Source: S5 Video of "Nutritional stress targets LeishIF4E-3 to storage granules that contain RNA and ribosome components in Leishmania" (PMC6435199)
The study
Leishmania amazonensis promastigotes, the flagellated form that lives in the sandfly gut, are grown in culture and deprived of all nutrients or of purines, amino acids or glucose alone. The authors test what each deprivation does to protein synthesis, to a cap-binding translation factor, and to the growth, viability, shape and motility of the cells.

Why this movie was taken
It is the glucose-deprivation movie in a set of five; the others show non-starved control cells and cells deprived of all nutrients (PBS), purines or amino acids. Mid-log cells were moved to DMEM lacking glucose, supplemented with glutamine, adenine, hemin, Hepes and antibiotics, for 24 h at 25°C, then filmed live. Single panel, phase contrast, 40x objective, inverted microscope, monochrome camera; no fluorescent marker, so grey levels report only optical contrast. The file has 198 frames; frame interval and scale are not given, and no clock or scale bar is printed.

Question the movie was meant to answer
How, if at all, do promastigotes move after 24 h without glucose?

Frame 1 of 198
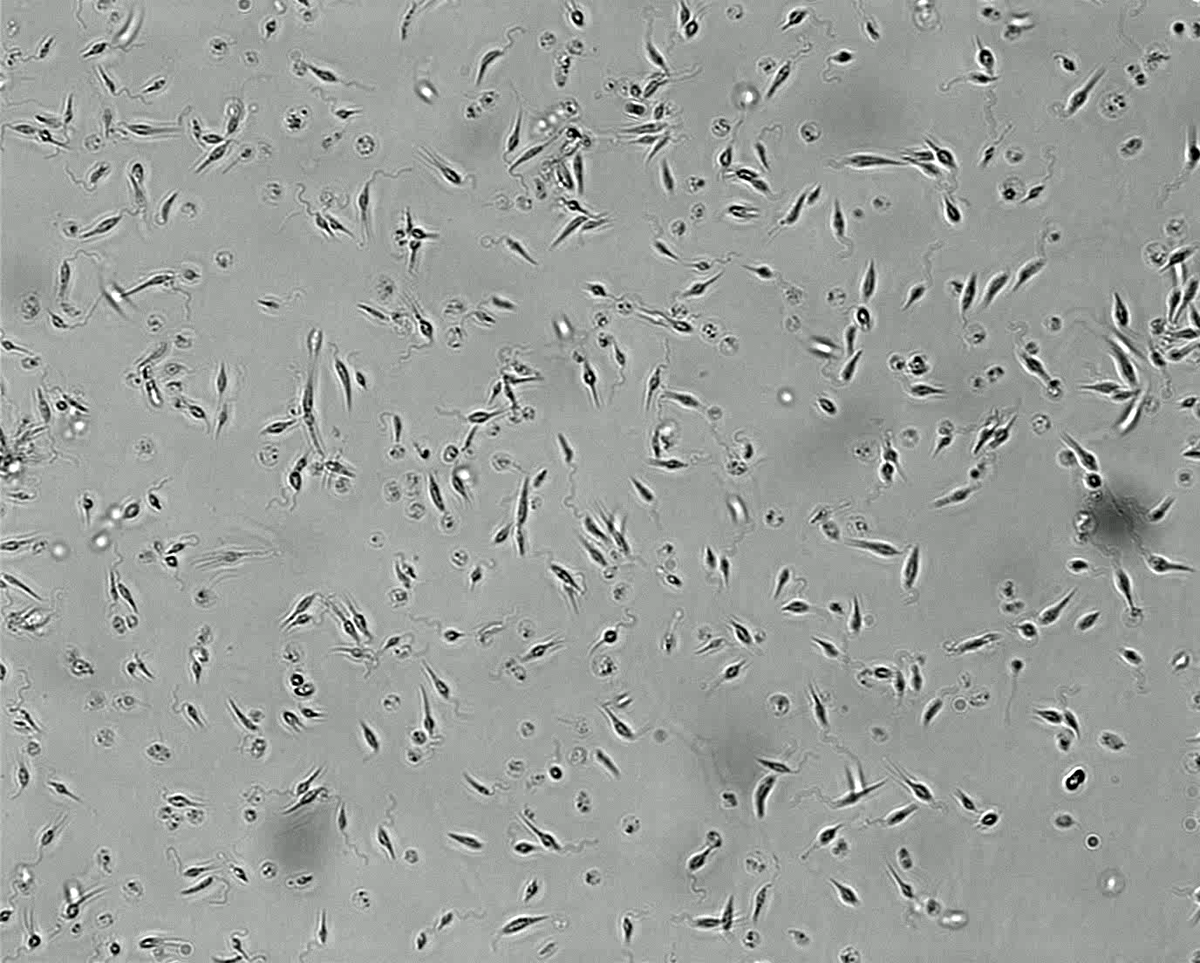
These are Leishmania promastigotes, each built around a cage of microtubules under the membrane that holds the body as a spindle, with a single flagellum emerging from the anterior pocket. In trypanosomatids generally, dynein motors burn ATP to slide the microtubules of the flagellar axoneme. Waves running from tip to base pull the cell along flagellum first, while base-to-tip beats reorient it. Sugar is normally broken down largely in glycosomes, but the single mitochondrion can also make ATP from amino acids. This medium lacks glucose yet still supplies amino acids, including glutamine, so the experiment asks whether 24 h on the remaining fuels leaves enough energy to swim.

Most cells here have kept the slender, tapered promastigote shape, so the cytoskeleton has largely survived the starvation. Many still carry a long flagellum, several thrown into regular bends, which fits beating but could also be a fixed curve; one frame cannot decide. Scattered among them are small round bodies with pale, granular interiors, probably damaged or dying cells, though phase contrast does not measure viability. Some cells touch in small clusters, and a few bright blurred ones probably lie above or below the focal plane. Whether the population is swimming is still open.

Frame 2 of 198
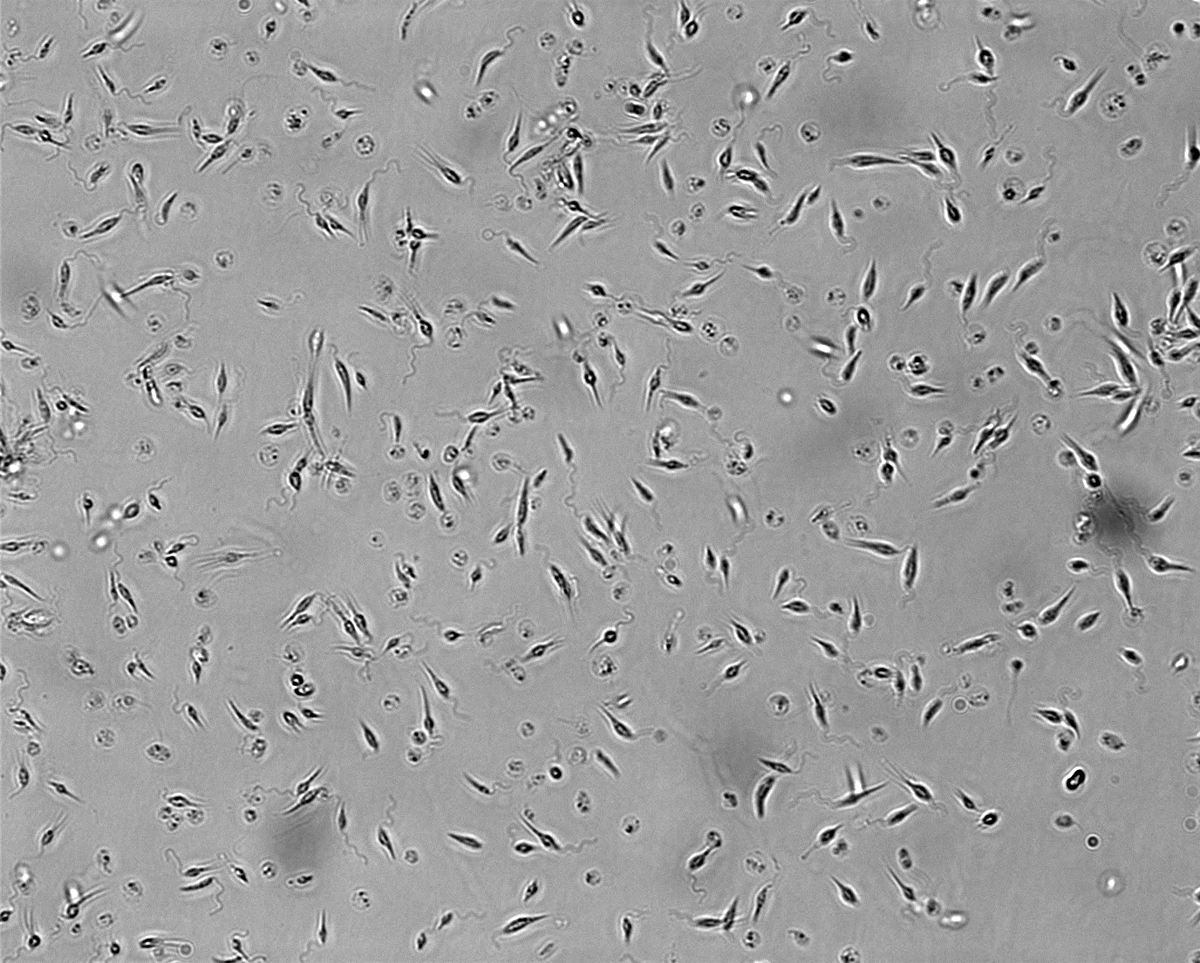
Several flagella are already being reshaped while the cell bodies stay where they were. Below the small star-shaped cluster of cells, one spindle's flagellum goes from a drawn-up coil to an extended wave. Another, hanging from a group of parallel cells, opens out of a fold. Beside the cluster at the left edge, the far part of one long flagellum rises and its end turns down. An axoneme is stiff, so a change of bending with no shift of the body fits dynein-driven bending better than drift or thermal motion. If so, those cells still have some ATP, presumably from amino acids or remaining reserves. The first frame is softened by compression, so only clear changes of shape count.

I see no clear swimming: spindle-shaped cells, round bodies and clusters alike hold their positions. One interval of unknown length may be too short to reveal slow travel, and some cells may be stuck to the surface or to each other. Neither the wave direction nor the fraction of beating cells can be read yet.

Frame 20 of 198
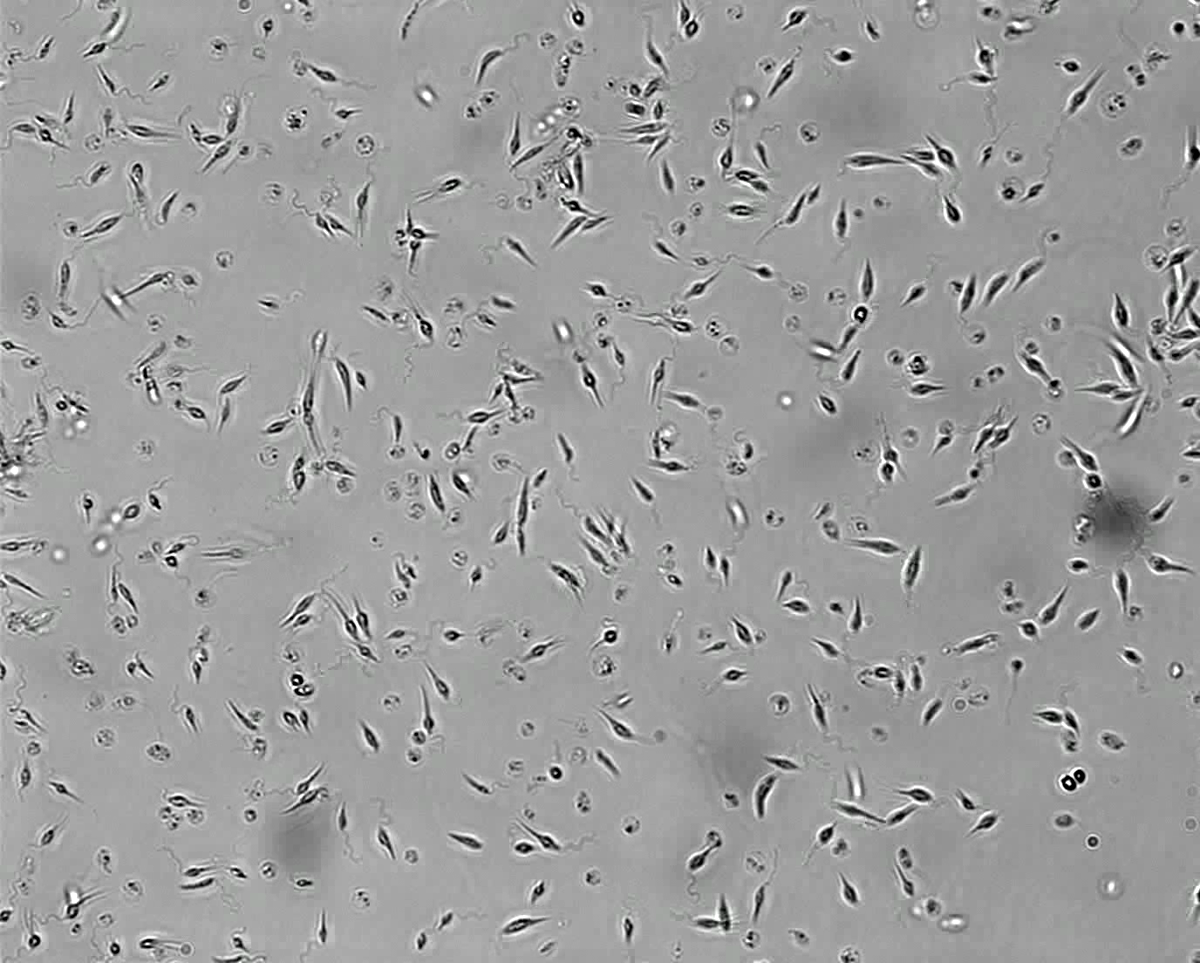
Many starved cells still bend their flagella, but the population is not swimming. A spindle beside the star-shaped cluster keeps its body still while its flagellum goes from a loop to a two-crested wave, back to a loop and then to a hook. Next to a pair of spindles at the upper right, another flagellum folds from upright into a tight curl and straightens again. A stiff axoneme would hardly be bent this much by thermal motion, so dynein is probably still at work on ATP made without external glucose. In other work, promastigotes survive without glucose by oxidising amino acids (PMC6070740).

Most bodies keep their positions and angles. One isolated cell above the star-shaped cluster swings from one diagonal, through nearly horizontal, to the opposite diagonal. The end bearing its flagellum stays in place while the pale, tapered posterior sweeps round. Its neighbours barely move, so bulk flow is a poor explanation; a beating flagellum turning a body held near its front fits better. Bending therefore continues without propulsion, either because the beat is weak or of the turning kind, or because cells are attached. Compression makes the faintest flagella unreliable late in the interval.

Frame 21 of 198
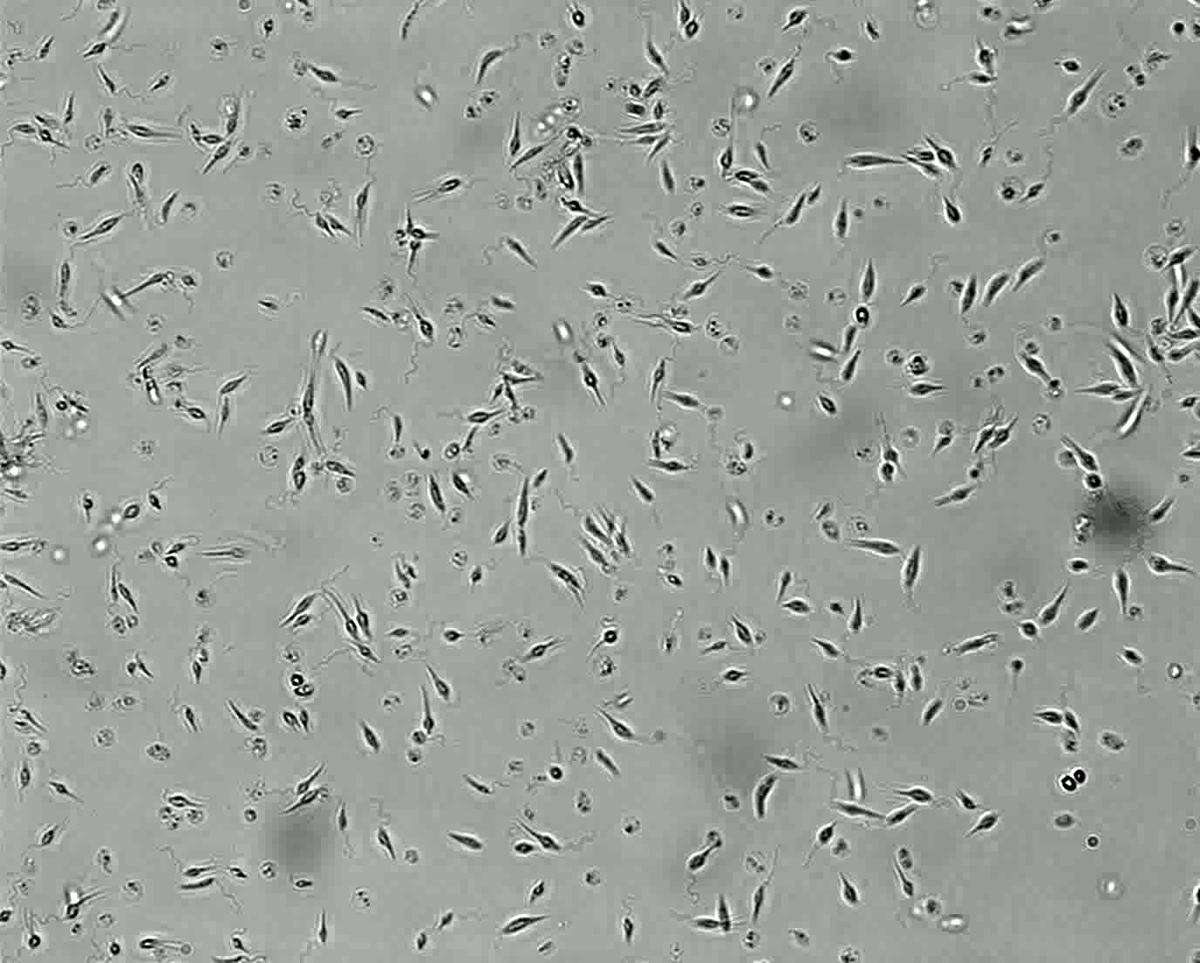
The starved promastigotes make no visible swimming progress over this single frame step. Spindle-shaped bodies, pairs joined end to end and rounded cells mostly keep their places and angles, and the few flagella that can still be traced look much as they did one frame before. The spindle beside the star-shaped cluster keeps its flagellum hooked.

This stillness says little about dynein. The image is now compressed enough to blur and partly freeze faint structures, and the same flagella changed shape repeatedly over the preceding frames. A pause between bends, a short frame interval and lost detail would all look alike here. The long flagellum beside the left-edge cluster seems to bend more tightly near the cells, but at this quality that cannot be trusted. What holds the bodies in place, whether weak beating, damage or adhesion, remains open.

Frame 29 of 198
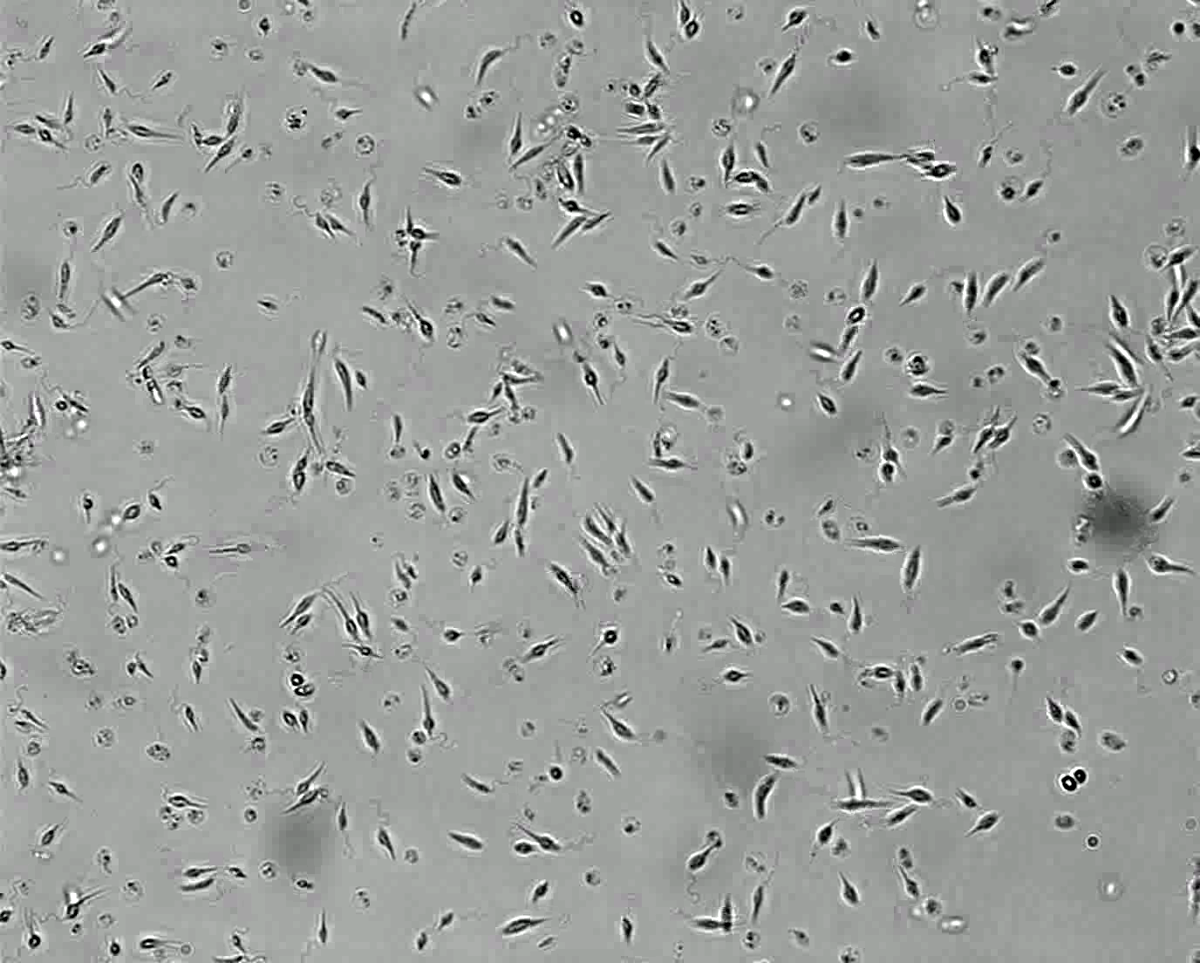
A small minority of the starved cells still reorient forcefully, but none visible here turns that into travel. In a chain of touching cells in the upper right, the end cell stays roughly upright, leans, then swings to nearly horizontal late in the interval while its partners hold still. An abrupt turn by one cell is better explained by an active flagellum working against an attachment than by flow or thermal jitter, though the flagellum itself is not resolved. The isolated pivoting cell also swings through another large angle near its old position, so its turning is repeated, consistent with continuing ATP-driven activity.

A cell seen end-on near the centre begins to tip over, and one beside the left-hand cluster turns from dark to bright, probably by tilting or changing height. Most other bodies hold their place and angle. The cluster's long flagellum is now too degraded by compression to add evidence about beating. Motility is therefore uneven: a few cells evidently retain energy, while low fuel, damage or adhesion could hold the rest.

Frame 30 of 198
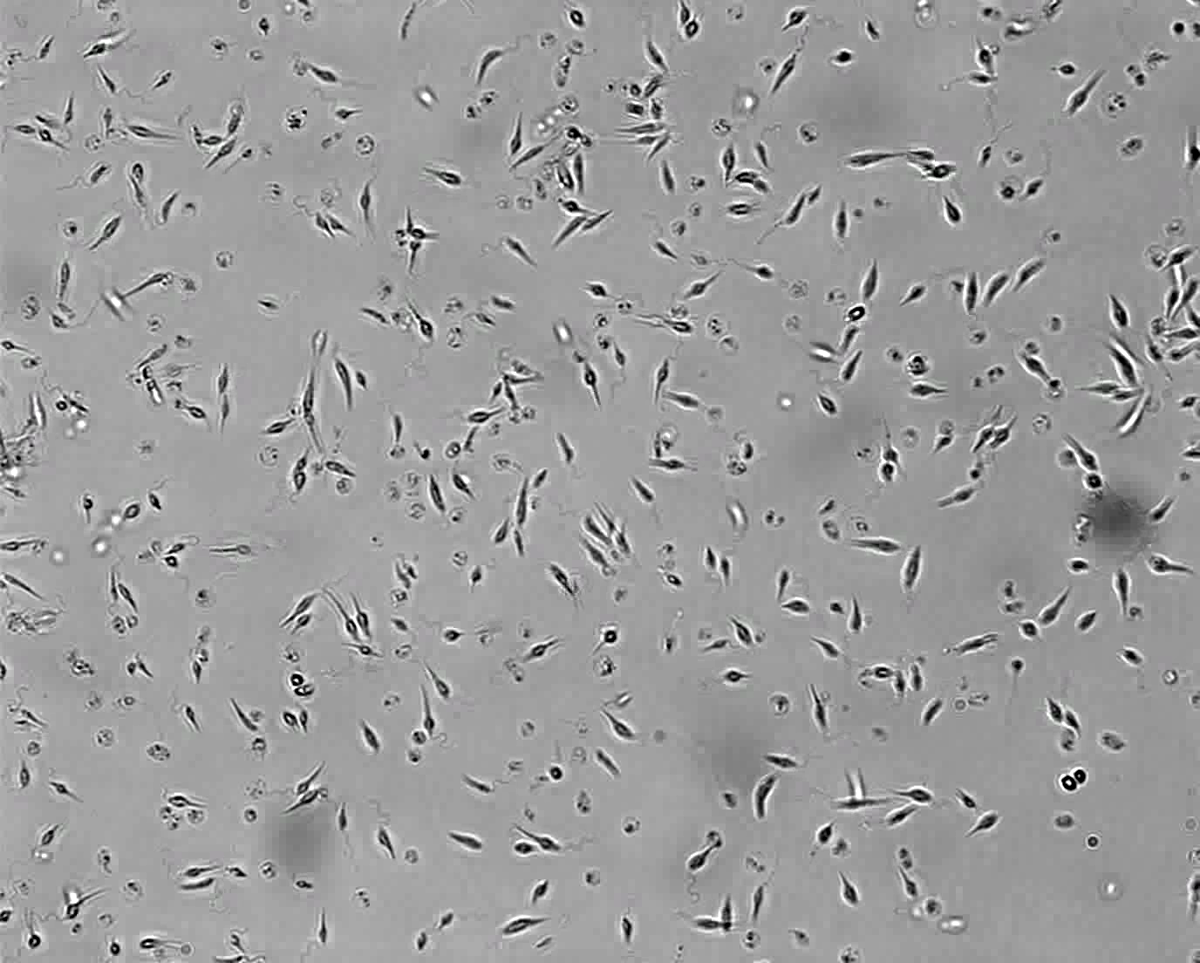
The starved promastigotes do not visibly swim over this single frame step. Paired cells, the star-shaped cluster, the long chain and the rounded bodies keep their places, and the forceful turns seen earlier do not clearly continue; the end-on cell near the centre tips a little further.

Individual flagella cannot settle much here, because compression is near its worst and faint structures are partly carried over from one frame to the next. One exception is a thicker, hooked flagellum on a close pair of cells near the upper right edge. It has kept the same bend since the first frame, when the image was sharp, so that axoneme is probably stalled or stuck down. The spindle beside the star-shaped cluster, whose flagellum flexed freely earlier, now shows no more than a slight change. Apparent stillness in such faint flagella is not evidence that their dynein lacks ATP.

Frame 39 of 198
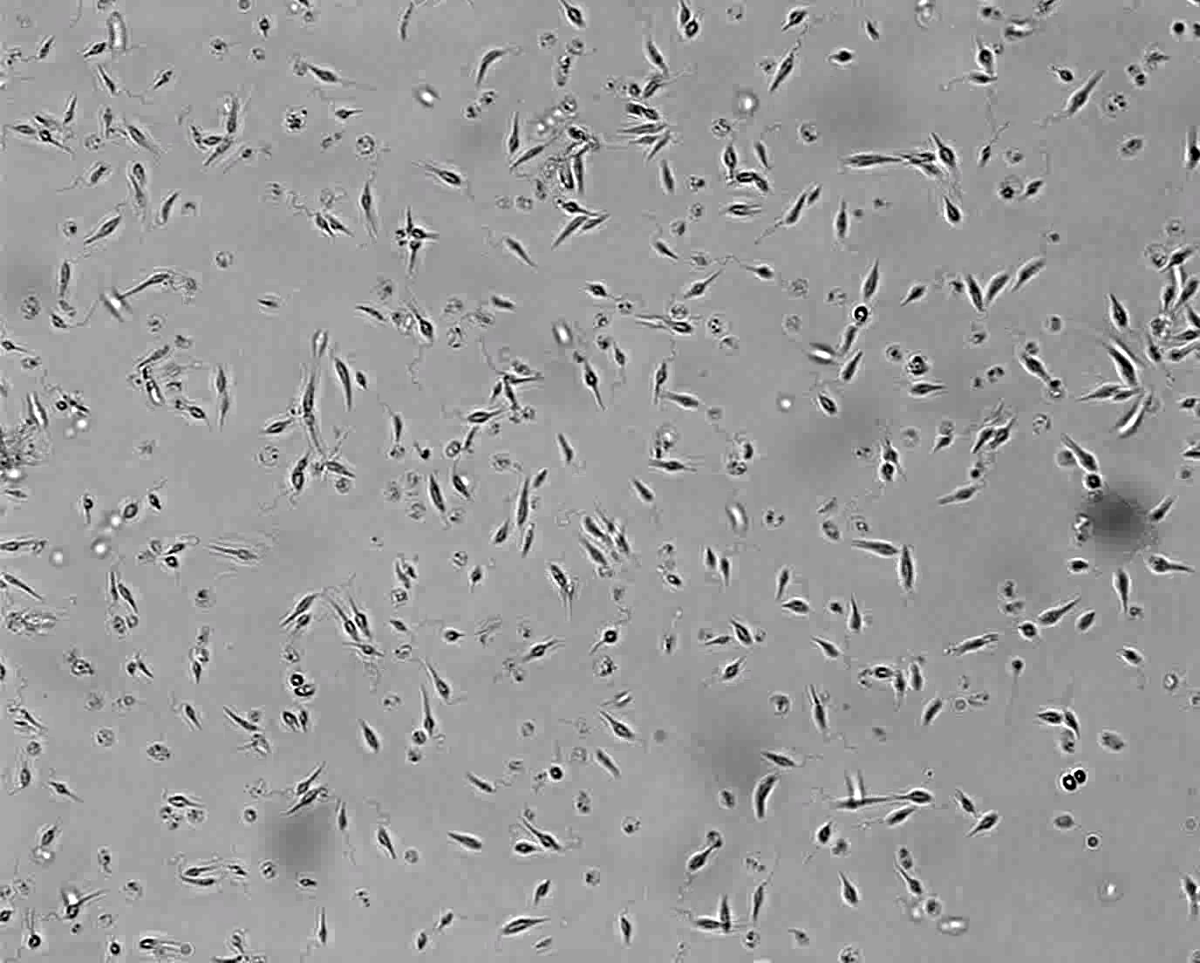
A few starved promastigotes keep turning against points that hold them, still without swimming. In the upper-right chain, the end cell rises from nearly horizontal to roughly upright, swings part of the way back, then stands up again while its partners stay almost fixed. Repeated large reversals fit a flagellum driving the cell around an attachment better than steady flow; its beat is probably still ATP-powered, though the flagellum's waveform is not resolved. Near the upper-left edge, a bright, out-of-focus cell beside a still, dark neighbour swings through horizontal to upright, so it probably hangs above the surface by one end. Below it, an elongated cell turns gradually from nearly horizontal to a diagonal.

The end-on cell near the centre becomes rounder again, so the tipping noted earlier looks like a small wobble, which thermal motion could also cause. Most bodies remain in place. Energy is therefore probably not exhausted in every cell, but this movie cannot tell how far adhesion, rather than low fuel, prevents travel.

